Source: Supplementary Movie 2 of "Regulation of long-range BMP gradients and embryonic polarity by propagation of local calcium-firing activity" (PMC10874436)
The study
The authors ask how a chick embryo, about 3 mm across, normally forms only one primitive streak (the site of gastrulation). They cut, drug and image living embryos to find which signals pass between distant regions and by what route. Regions of interest are the central area pellucida, the marginal zone around it and the outermost area opaca.

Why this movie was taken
It is part of the basic description of calcium in unmanipulated embryos. A living embryo at the pre-primitive-streak stage was loaded with the calcium dye Cal-520 AM (brighter when calcium rises) and filmed on an inverted confocal microscope. No drug, bead or excision is mentioned for this movie. Left panel: bright field. Right panel: dye fluorescence, in pseudo-colour representing intensity. Only part of the embryo is in view; regions are not labelled. The printed clock is mm:ss, running 00:00 to 12:27 over 210 frames (about 3.6 s apart if evenly spaced). No scale bar is visible.

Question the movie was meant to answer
Is there calcium activity in the embryo at this stage and, if so, what is it like in space and time?

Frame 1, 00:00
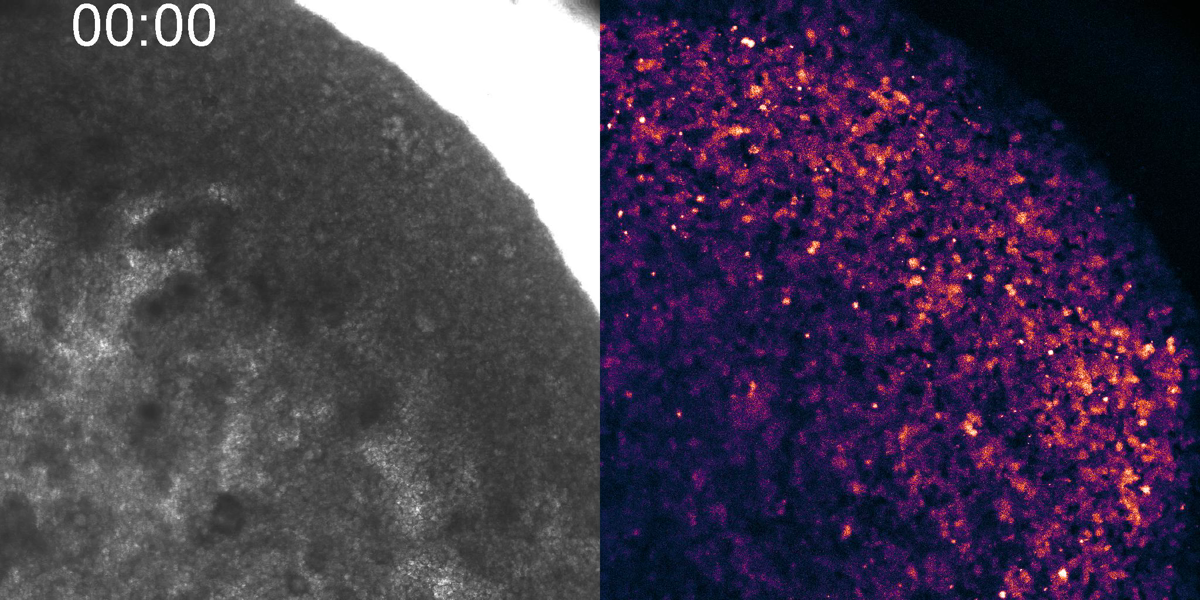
The blastoderm here is a sheet of thousands of cells about to choose where to gastrulate. Its upper layer, the epiblast, is a continuous epithelium, with hypoblast cells gathering beneath its centre. In bright field, the dense outer band is probably yolk-rich area opaca together with some marginal zone, because yolky germ-wall cells underlie both (PMC9270967). The more translucent interior is probably area pellucida, its dark clumps perhaps hypoblast islands or yolky cells. No boundary between the three regions is sharp. In other work, the posterior marginal zone induces the streak through Vg1/GDF1 and Nodal, while the rest of the embryo is kept from making another.

Cells generally hold cytosolic calcium low by pumping it out or into the ER. Release through IP3 receptors or entry across the membrane raises it briefly, and gap junctions can pass the signal on, so calcium could link distant regions. This movie asks whether unmanipulated cells show such activity.

At the start, Cal-520 is uneven: single cells and small clusters stand out among dim neighbours, mostly in a broad peripheral band, while the interior and extreme rim are dimmer. Some cells may have high calcium, but dye loading, tissue thickness or focus could give the same pattern, and the tiniest brightest specks may be dying cells or debris. Only change over time can separate these.

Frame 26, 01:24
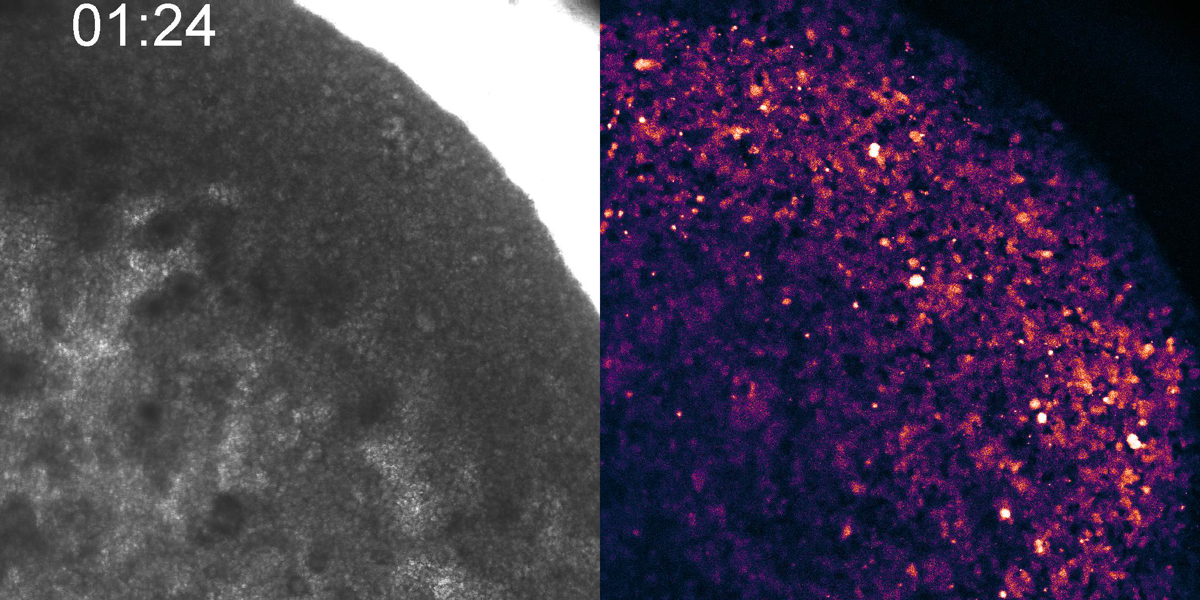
Individual cells are raising their calcium on their own schedules, which answers part of the question: this embryo is active without any stimulus. Within 84 seconds Cal-520 climbs steeply at about nineteen separate sites, more than a dozen of them strongly, nearly all in the peripheral band. Most of the strong ones climb within about 10 to 30 seconds and, once bright, hold; the earliest stay up for over a minute. Dye loading cannot explain such rises, and the still bright-field tissue argues against a focus shift.

The active units take two forms. Some are single, rounded cells, including a large one in the inner part of the band that is near-maximal by about 00:20. Others are pairs lit together, such as one in the outer part of the band that rises at about 00:35. Other bright clusters fade over the same period, so some elevations are reversible. The onsets follow no front. One cell beside an already active one brightens about half a minute later, perhaps through local coupling, but no wave spreads further.

A fast rise with a long plateau suggests store release sustained by calcium entry, though this is a guess. Dying cells losing calcium control could look similar; recovery of these same cells would argue against that.

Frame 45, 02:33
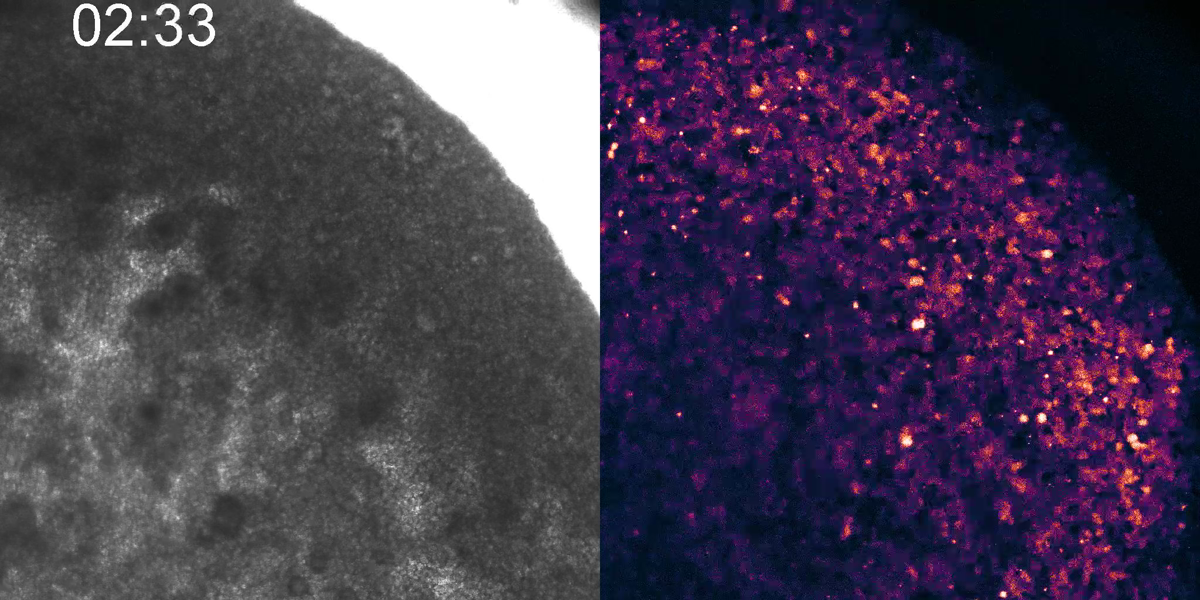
The calcium elevations now prove to be reversible in the same cells whose rise we saw, so they are transients, which makes cell death an unlikely explanation for these cells. The bright pair in the outer part of the band holds until about 01:45, is half-way down by 02:12 and is only slightly raised at 02:33. Single cells elsewhere in the band follow: one in its inner lateral part is half recovered by about 02:10, and the large rounded inner cell by about 02:30, while the two most lateral groups decline less. Recovery takes tens of seconds, slower than the rise, as expected if pumps gradually return calcium to the ER and out of the cell once release or entry wanes.

As the large rounded cell dims, its outline narrows and looks two-lobed by about 02:20. It may be dividing, although its saturated signal could have hidden its shape before and no chromatin marker is present.

Meanwhile new cells fire: one by 01:36, another between 01:45 and 01:57, a third between 02:12 and 02:21. The third lies a few cell widths from the fading rounded cell, but the cells between stay dim, so there is no sign of stepwise spread. Activity remains sporadic and local. Some active spots are doublets, perhaps coupled neighbours or recent daughters.

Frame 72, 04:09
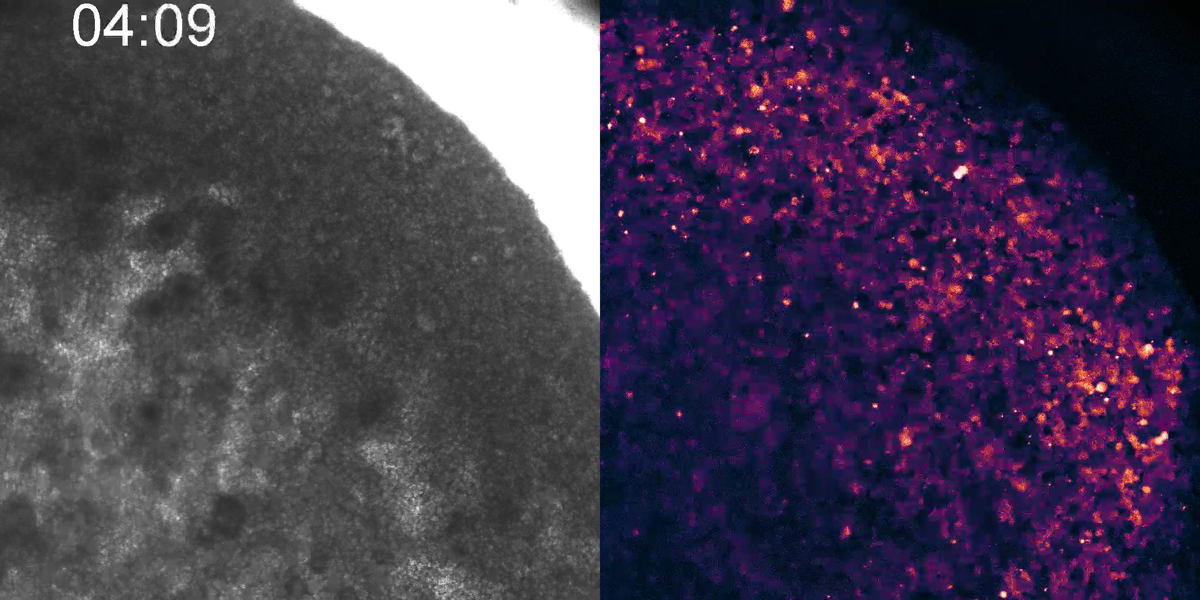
The set of active cells is turning over: earlier transients end while others start elsewhere in the peripheral band, so activity persists although no single cell stays responsible for it. The large rounded cell in the inner band and the pair nearer the rim are back close to their neighbours by about 03:05. The cells that fired last in the inner band are half recovered by about 03:24 and reach background by about 04:00. The most interior active cell declines more slowly and is still above its surroundings at 04:09. A new cell rises by 03:06 among the lateral cells and is still elevated more than a minute later. Two doublets then switch on, one toward the outer rim between 03:36 and 03:51, the other laterally by 04:09, with onsets too scattered for a travelling front. In each doublet the two halves rise within a few seconds of one another.

One sequence hints at communication. As the inner cell declines, its immediate neighbour becomes brighter by 03:06, stays up at 03:24 and fades by 04:09. A messenger such as IP3 or calcium might have crossed a gap junction, though chance timing is possible. No further cell follows, so any coupling here stays short-range.

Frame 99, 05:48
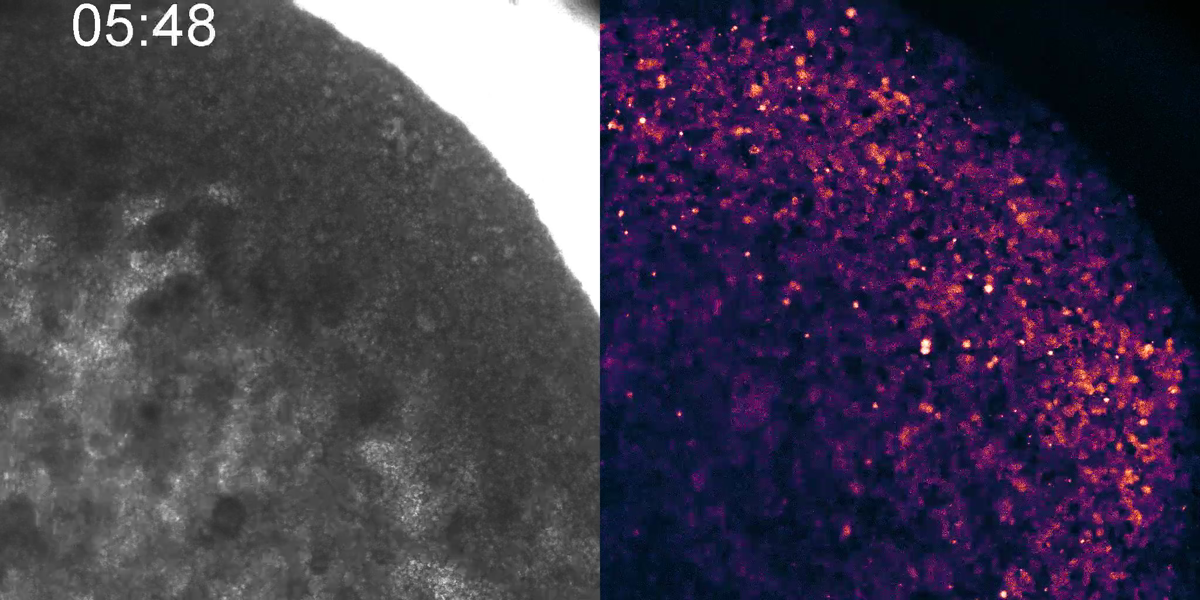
The band keeps handing activity from spent cells to fresh ones. The outer-rim doublet lets its calcium fall sharply between 04:27 and 04:50 and is near background by 04:57, about a minute after onset. The lateral doublet reaches half its peak at about 05:15, and the bright cell inside it at about 05:30, after more than two minutes up. That cell is still a little above background at 05:48, so cells differ greatly in how long release or entry outlasts clearance.

New transients then appear in the middle and inner band. Another doublet and a weaker cell some three to four cell widths away, across a dim gap, rise between 04:57 and 05:15. Two more spots follow by about 05:35, one of them strong, and all remain elevated at 05:48. Both halves of the doublet rise within seconds of each other, fitting gap-junction coupling or sister cells that still share timing.

These onsets look more clustered than earlier ones, but the cells between stay dim, and a few scattered onsets can fall close together by chance. A shared local cue is possible; a contact-relayed wave is not visible.

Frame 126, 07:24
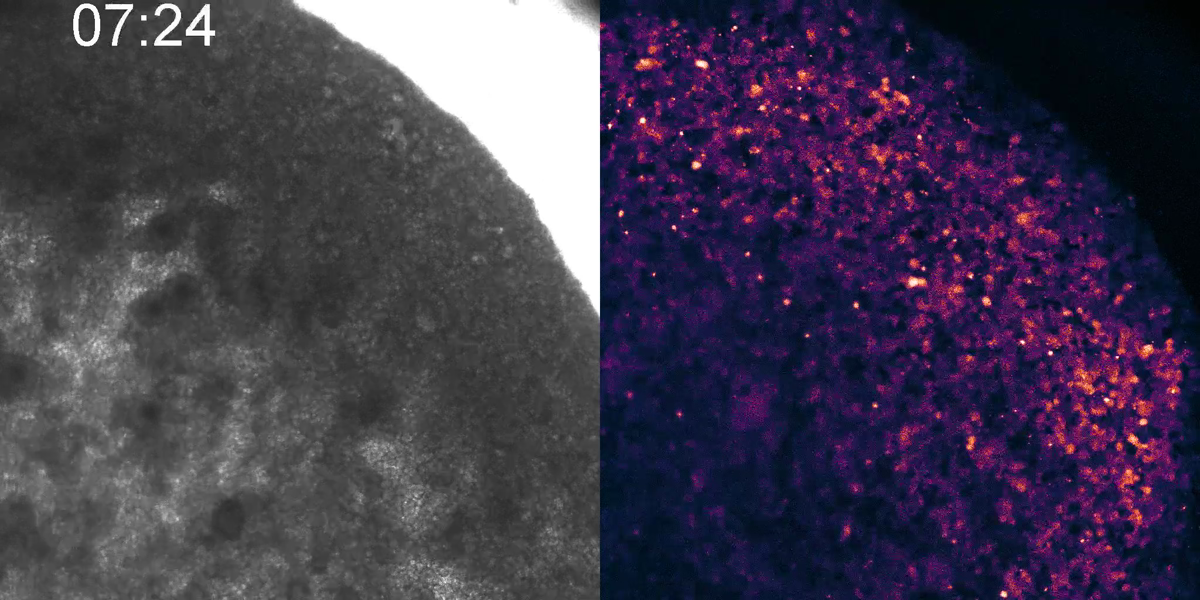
Cells of the peripheral band keep producing brief, separately timed calcium transients. The two halves of the strong doublet decline together, from near-maximal at 06:00 to well under half by 06:51. Their shared time course supports coupling or sister identity more than coincidence. A cell at the band's inner margin fires and recovers faster, rising by 06:00 and gone by 06:51, so transient length again varies between cells.

New activity starts at separated sites: one cell by 06:36 in a distant part of the band, an inner doublet by 06:51, and two widely separated doublets that become strongly bright between 07:06 and 07:27. No front links these onsets. One of the last two, in the middle of the band, sits where the large rounded cell fired in the first two minutes. A single round active cell has been followed at one place by an active pair, which would fit a cell that divided and whose daughters now fire, although the cell was not labelled.

The strong single cell falls after about 06:40, and by then a cell apparently touching it has begun to rise. Both are visible at once, so this is a second neighbour sequence rather than one cell moving. IP3 or calcium crossing a gap junction could explain it, but so could chance, and nothing spreads beyond it. The central interior remains comparatively quiet, though weaker loading there could hide transients.

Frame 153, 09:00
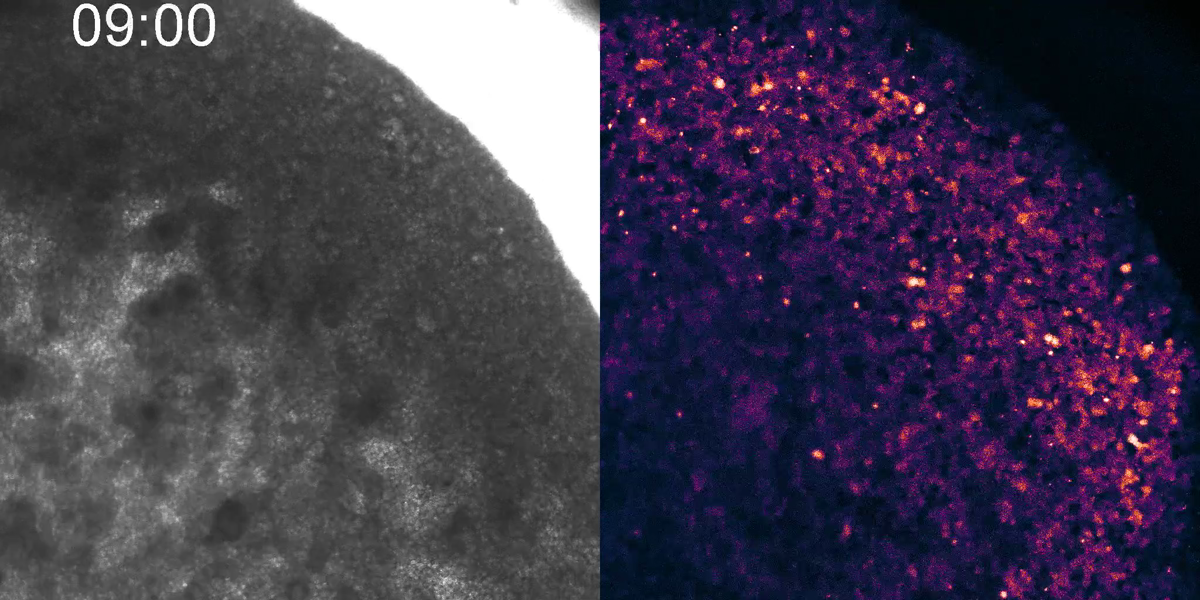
Places that fired in the first minutes are firing again, now often as pairs. The mid-band doublet, on the site of the large rounded cell, is near-maximal in both halves from about 07:45 to 08:35 and declines by 09:00; one half led the other by about 25 seconds. The outermost lateral doublet, which rises by 07:55, lies where a pair was active from 01:00 to 02:45 and is now longer and narrower. A weaker lateral spot that rises by about 08:30 is a doublet where a single round cell fired at 00:40. The most economical explanation is that a rounded, probably mitotic cell fires once and its separating daughters fire together about seven to eight minutes later. Without chromatin or membrane labels this stays a strong guess, and coupled neighbours re-firing remain possible. Bright field does not resolve division here.

A second lateral doublet, about ten cell widths from the outermost one, rises within seconds of it and outlasts 08:48, its two halves together. Near the mid-band doublet, across a dim gap, another pair begins to brighten by 08:30, and near the outer rim a cell activates by 08:48. No front connects any of these.

By 08:30 a cell well inside the band also raises its calcium and stays elevated. Interior cells can therefore fire detectably, so their sparse activity is probably not only poor dye loading, although weaker events could still be missed.

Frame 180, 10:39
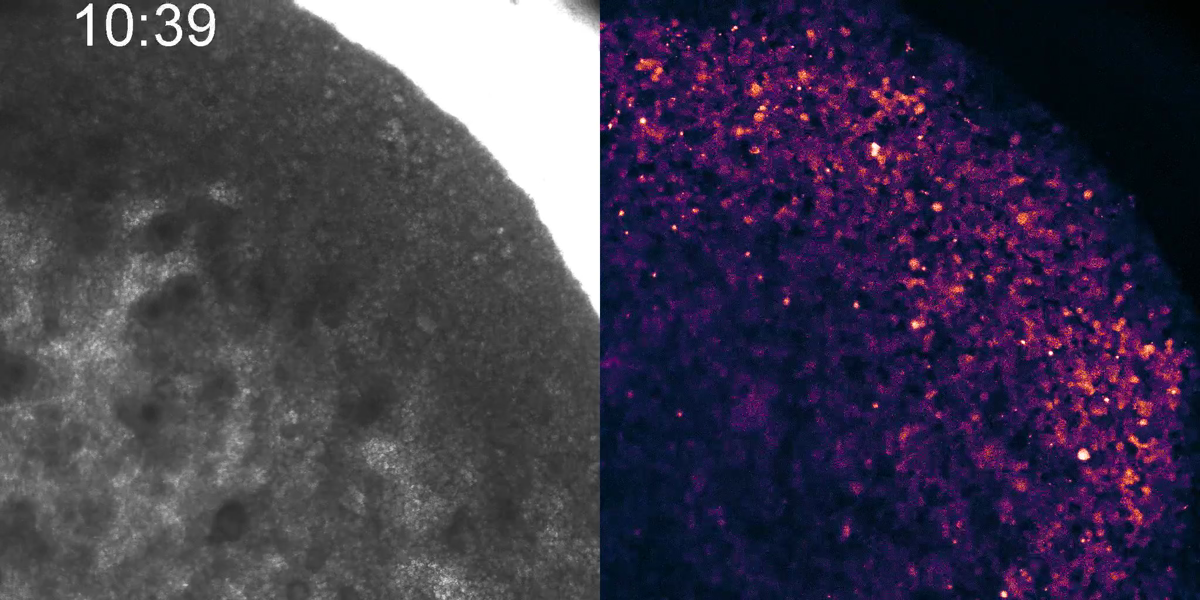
The band's calcium activity continues as a steady turnover, with further early sites firing again. The strong mid-band and lateral doublets of 09:00 fall toward background by 09:33–10:00. The cell well inside the band is largely recovered by about 09:51, so interior cells also make true, reversible transients, only less often.

Replacements fire at scattered sites: one cell near the rim by 09:15, then by 09:33 a mid-band cell, an inner doublet and a single cell about four cell widths from it. The single cell and the doublet rise and fall at nearly the same times, both half recovered by about 10:20, while the cells between stay dim, so equal duration does not need a visible relay. By 10:21 a strong, rounded lateral cell has switched on far away.

The pair that began to brighten near the mid-band doublet at 08:30 stays up until about 10:30, and one half fades first, so its partners, if coupled, do not fully share calcium clearance. It lies where a pair fired at about 02:30. The outer-band doublet rising from about 10:15 is likewise on the site of the pair that fired at 00:35, beside the same neighbour, and one half leads the other by roughly 15 seconds. The repeat intervals are about six and a half and nine and a half minutes. These places seem to be re-used by the same cells or their daughters. A few tiny specks never change, fitting debris or dead cells rather than signalling.

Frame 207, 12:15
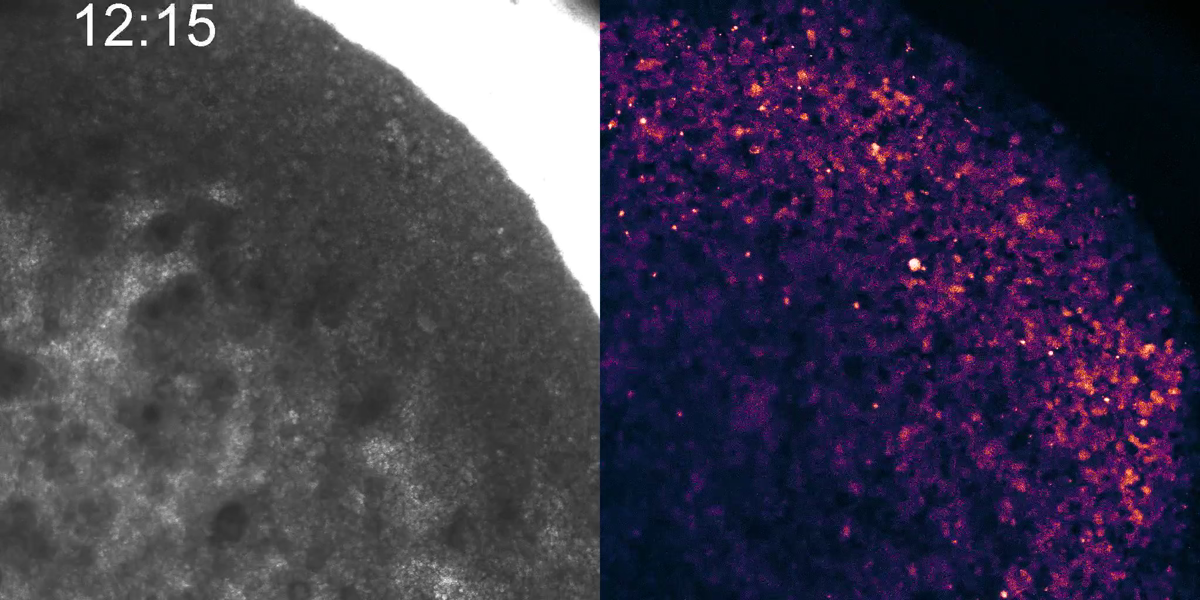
The band is now mostly finishing old transients, with only one strong new one starting, so firing is irregular as well as sporadic. A cell in the inner part of the band, only modestly elevated at 10:39, is near-maximal by 10:57 and still is at 12:15. That is a rise within about 18 seconds followed by a plateau of at least 78 seconds, the same fast-on, sustained pattern as before. It is nearly circular, like the rounded cells that fired before a pair appeared in their place, so it may be in mitosis. Its neighbours stay at their own levels throughout, so a prolonged high-calcium state does not by itself recruit adjacent cells. This weakens the idea that the earlier neighbour sequences reflect a general relay.

Clearance again proceeds at its own pace in each cell. A weaker inner-band spot is down by 10:57. The strong lateral cell holds until about 11:24, is half-way down by about 11:50 and nears background at 12:15. The outer doublet behaves differently: its second half joins the first, both are near-maximal from about 11:00 to 11:50, and the fall begins only around 12:00, leaving it about half elevated at 12:15. Two weaker cells in the lateral band also rise and fall in this interval.

Across twelve minutes, I see local, reversible transients and no travelling wave in this part of the embryo; regions out of view, or slower or fainter signals, remain untested.

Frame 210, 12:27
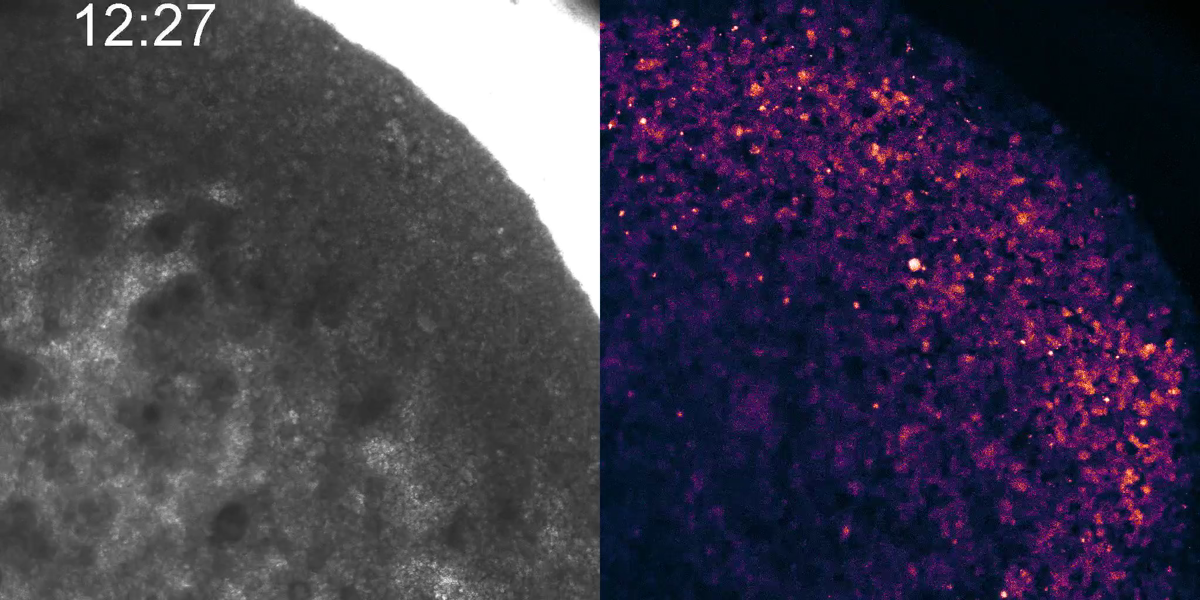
The cells barely change in these last 12 seconds, as expected when each transient lasts tens of seconds or more. The strong inner-band cell is still near-maximal, at least 90 seconds after its rise, and its neighbours have not followed. The movie ends before it recovers, so this cell, unlike earlier ones, cannot be shown to be reversible. Its compact, rounded outline would fit a cell in mitosis or a dying one. The tiny speck beside it has been there since the start, so it says nothing about this event. The outer-band doublet keeps clearing calcium but is still somewhat above its surroundings. One cell near the rim looks brighter by 12:27, and the site of the outer doublet that fired at 03:45 is brightening too, both too late to tell whether they are firing.

The movie therefore answers its question: unstimulated cells make sporadic, mostly reversible calcium transients, singly or in pairs, mainly in the peripheral band, with some sites active more than once and no wave visible here. Whether these events carry information between distant regions, or affect streak formation, requires perturbation to test.

